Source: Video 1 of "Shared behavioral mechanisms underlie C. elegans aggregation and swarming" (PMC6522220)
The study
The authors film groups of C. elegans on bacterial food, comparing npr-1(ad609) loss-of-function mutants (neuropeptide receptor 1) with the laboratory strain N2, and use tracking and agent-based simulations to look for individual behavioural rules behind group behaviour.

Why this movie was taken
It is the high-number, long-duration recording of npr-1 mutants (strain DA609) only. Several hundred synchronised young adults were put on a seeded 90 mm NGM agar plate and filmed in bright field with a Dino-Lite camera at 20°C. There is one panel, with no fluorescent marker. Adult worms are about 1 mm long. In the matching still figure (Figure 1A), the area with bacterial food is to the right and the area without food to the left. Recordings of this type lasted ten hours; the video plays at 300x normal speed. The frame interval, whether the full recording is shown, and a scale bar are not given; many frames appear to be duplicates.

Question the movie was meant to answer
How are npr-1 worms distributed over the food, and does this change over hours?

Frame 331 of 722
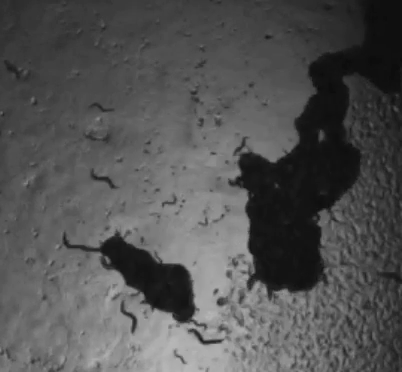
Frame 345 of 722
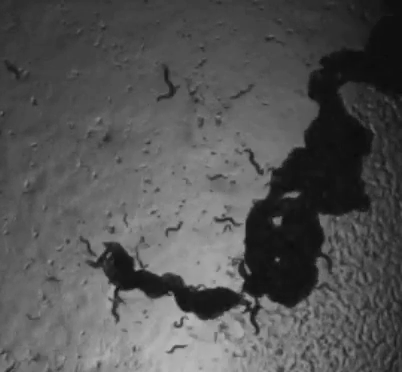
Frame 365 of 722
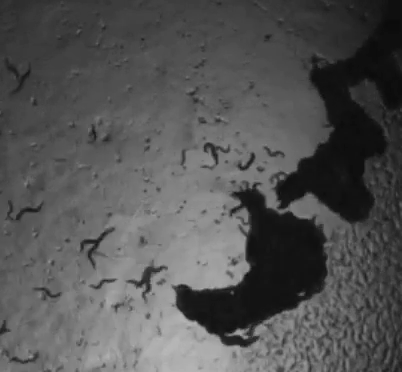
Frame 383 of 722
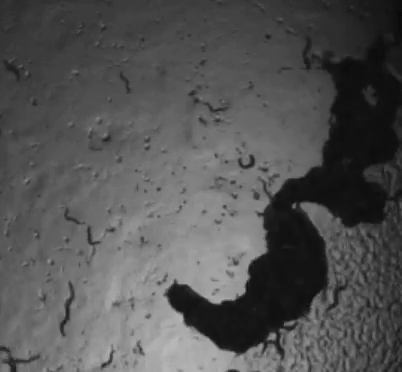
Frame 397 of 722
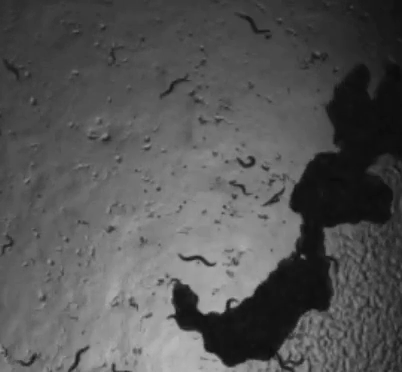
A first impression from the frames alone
Lone worms keep returning to the place where the last crumb of lawn disappeared. Seen: the textured patch between the groups (309-331) shrinks to a small cluster of specks by about 350-383, and these persist. The swarm has moved on, yet worms lie on or beside this spot in frames 494, 535 and 597. Several adults tangle there at 618, and a small body stays there from 625. The notes treat the coiled worm, the tangle and the lingering worm as separate social or resting events and do not link them to the former food remnant. Inference: a residue of bacteria, eggs or worm secretions may hold passing worms briefly, so the late 'pair contacts' may be shared visits to a resource rather than failed aggregation. Chance crossings and selective attention to one spot are real alternatives.

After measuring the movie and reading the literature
Worms pause at one leftover lawn spot
After the feeding swarm moved on, stray worms came seven times to one small clump left from the lawn, an ordinary number of visits, but two of the seven stays were long; whether leftover food held them was not tested.

The tests that would settle the cause, labelled bacteria and placed crumbs, cannot be run on this movie, and the visit-rate test came out against attraction. What follows concerns one spot in one recording.

When the npr-1 swarm strips the lawn it leaves dark clumps on cleared agar. The reader proposed that stray worms keep returning to one clump because it still holds food or another cue. The site is real: at frames 301-331 it is the tip of a lawn tongue joined to the main lawn, thinned by worms at 335-343, leaving two clumps by 355. It is not the last food on the plate. Figure 1A sets the clock at about 10 s per file frame.

Seven runs of occupation follow, and all seven include a worm at the clumps by eye. One worm lies almost still from 581 to about 613, roughly five minutes, before a brief tangle at 615-619. The lasting 'small body' after 625 is the clump pushed into a new shape, with a worm on it again at 641-649.

Seven visits is ordinary: about 25 of 114 non-overlapping discs equal it. Time occupied is not: 27%, matched by only about 1.4 of 114, and first among 15 separated speck clusters. Two of seven visits last two minutes or more, against 11.5% of visits elsewhere, but 11.5% of sites also have two long visits. Much of the excess is one stay; without it 9% of discs match, and removing every disc's longest run leaves the spot in the top 4.5%. The spot was chosen after viewing.

A general crumb effect is not seen: stopped worms do not lie on more speck material and speck-rich discs are no busier. One former-lawn area with almost no specks is occupied 31% of the time. The clump does not fade as if eaten. Yet this clump may differ from others, and several visitors have an end on it, so leftover food here is not excluded.

I put chance with ordinary pausing at about 50%, a holding cue at 40%, social contact at 10%. That late pair contacts are shared resource visits rests on one tangle and is not supported.

The source passages, Figure 1, its first supplement and Figure 7 do not report strays at remnants. Short and long stays on small patches are known (PMC12422737). Video 2 shows no lawn and Video 7 is simulated, so repetition is untestable.

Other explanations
1. Residual bacteria, eggs or secretions hold worms at this clump: about 40%. For: lawn origin of the site, high occupancy, 2 of 7 long stays, ends at the clump; slowing on small food patches is known. Against: ordinary visit number, no general speck effect, darkness not decreasing. Other clumps might differ in content, so their ordinary occupancy does not exclude it. The deciding test (food label, placed crumbs) cannot be run here.
2. Social contact, a stopped worm holding others: about 10%. It could contribute to the 615-619 tangle but not to the first stop at 581, when no adult was there at 577-579.
3. Artefact: whole worms are seen in every run, so it is rejected for the visits; it does explain the lasting mark between visits after 625.
The reader's wider claim that late pair contacts are shared resource visits rests on 1 tangle here; a pair at frame 715 is off the spot, and pairs were not systematically counted. Not supported.

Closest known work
Nearest opened: PMC12422737. Single C. elegans on small dilute bacterial patches slow at the edge and make short (<2 min) and long (2-60 min) visits, first near chance residence, later more. Same: brief and multi-minute stays at small sites. Different: made patches of about 1.8 mm with known bacteria, not an unlabelled swarm remnant. Left as new: only a possible example at one natural leftover of an npr-1 swarm, cause untested.
PMC8260229 (opened): worms leave depleting patches and later avoid pheromone marking them; no pauses at crumbs in the passages read.
PMC7202895 (abstract only): oxygen, slowing and swarming in aggregates.
PMC4358340 (abstract only): local then global search without food, a general source of uneven occupancy.

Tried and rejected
First segmentation retained two immobile worm-like marks; replaced by a rolling temporal median. Radius 8 and 16 px: occupancy top 0.4% and 4.4%, visits ordinary at 24% and 44%. Overlapping discs in checks are not independent, so a check repeats with non-overlapping grids. The a check speck list had tied repeats; replaced by 15 separated clusters. My first reading that 529-535 was mostly a reshaped clump was wrong: an adult is there at 529. Speck load v occupancy rho 0.13, visits rho 0.05; their p values are not meaningful with overlapping discs. The former-lawn area at (280,125), with almost no specks, has occupancy 0.31, higher than the spot, so high occupancy does not need a clump; I cannot exclude invisible residue there. Fading of the clump: not found. 'Return' by the same animal is untestable at 20 s sampling.

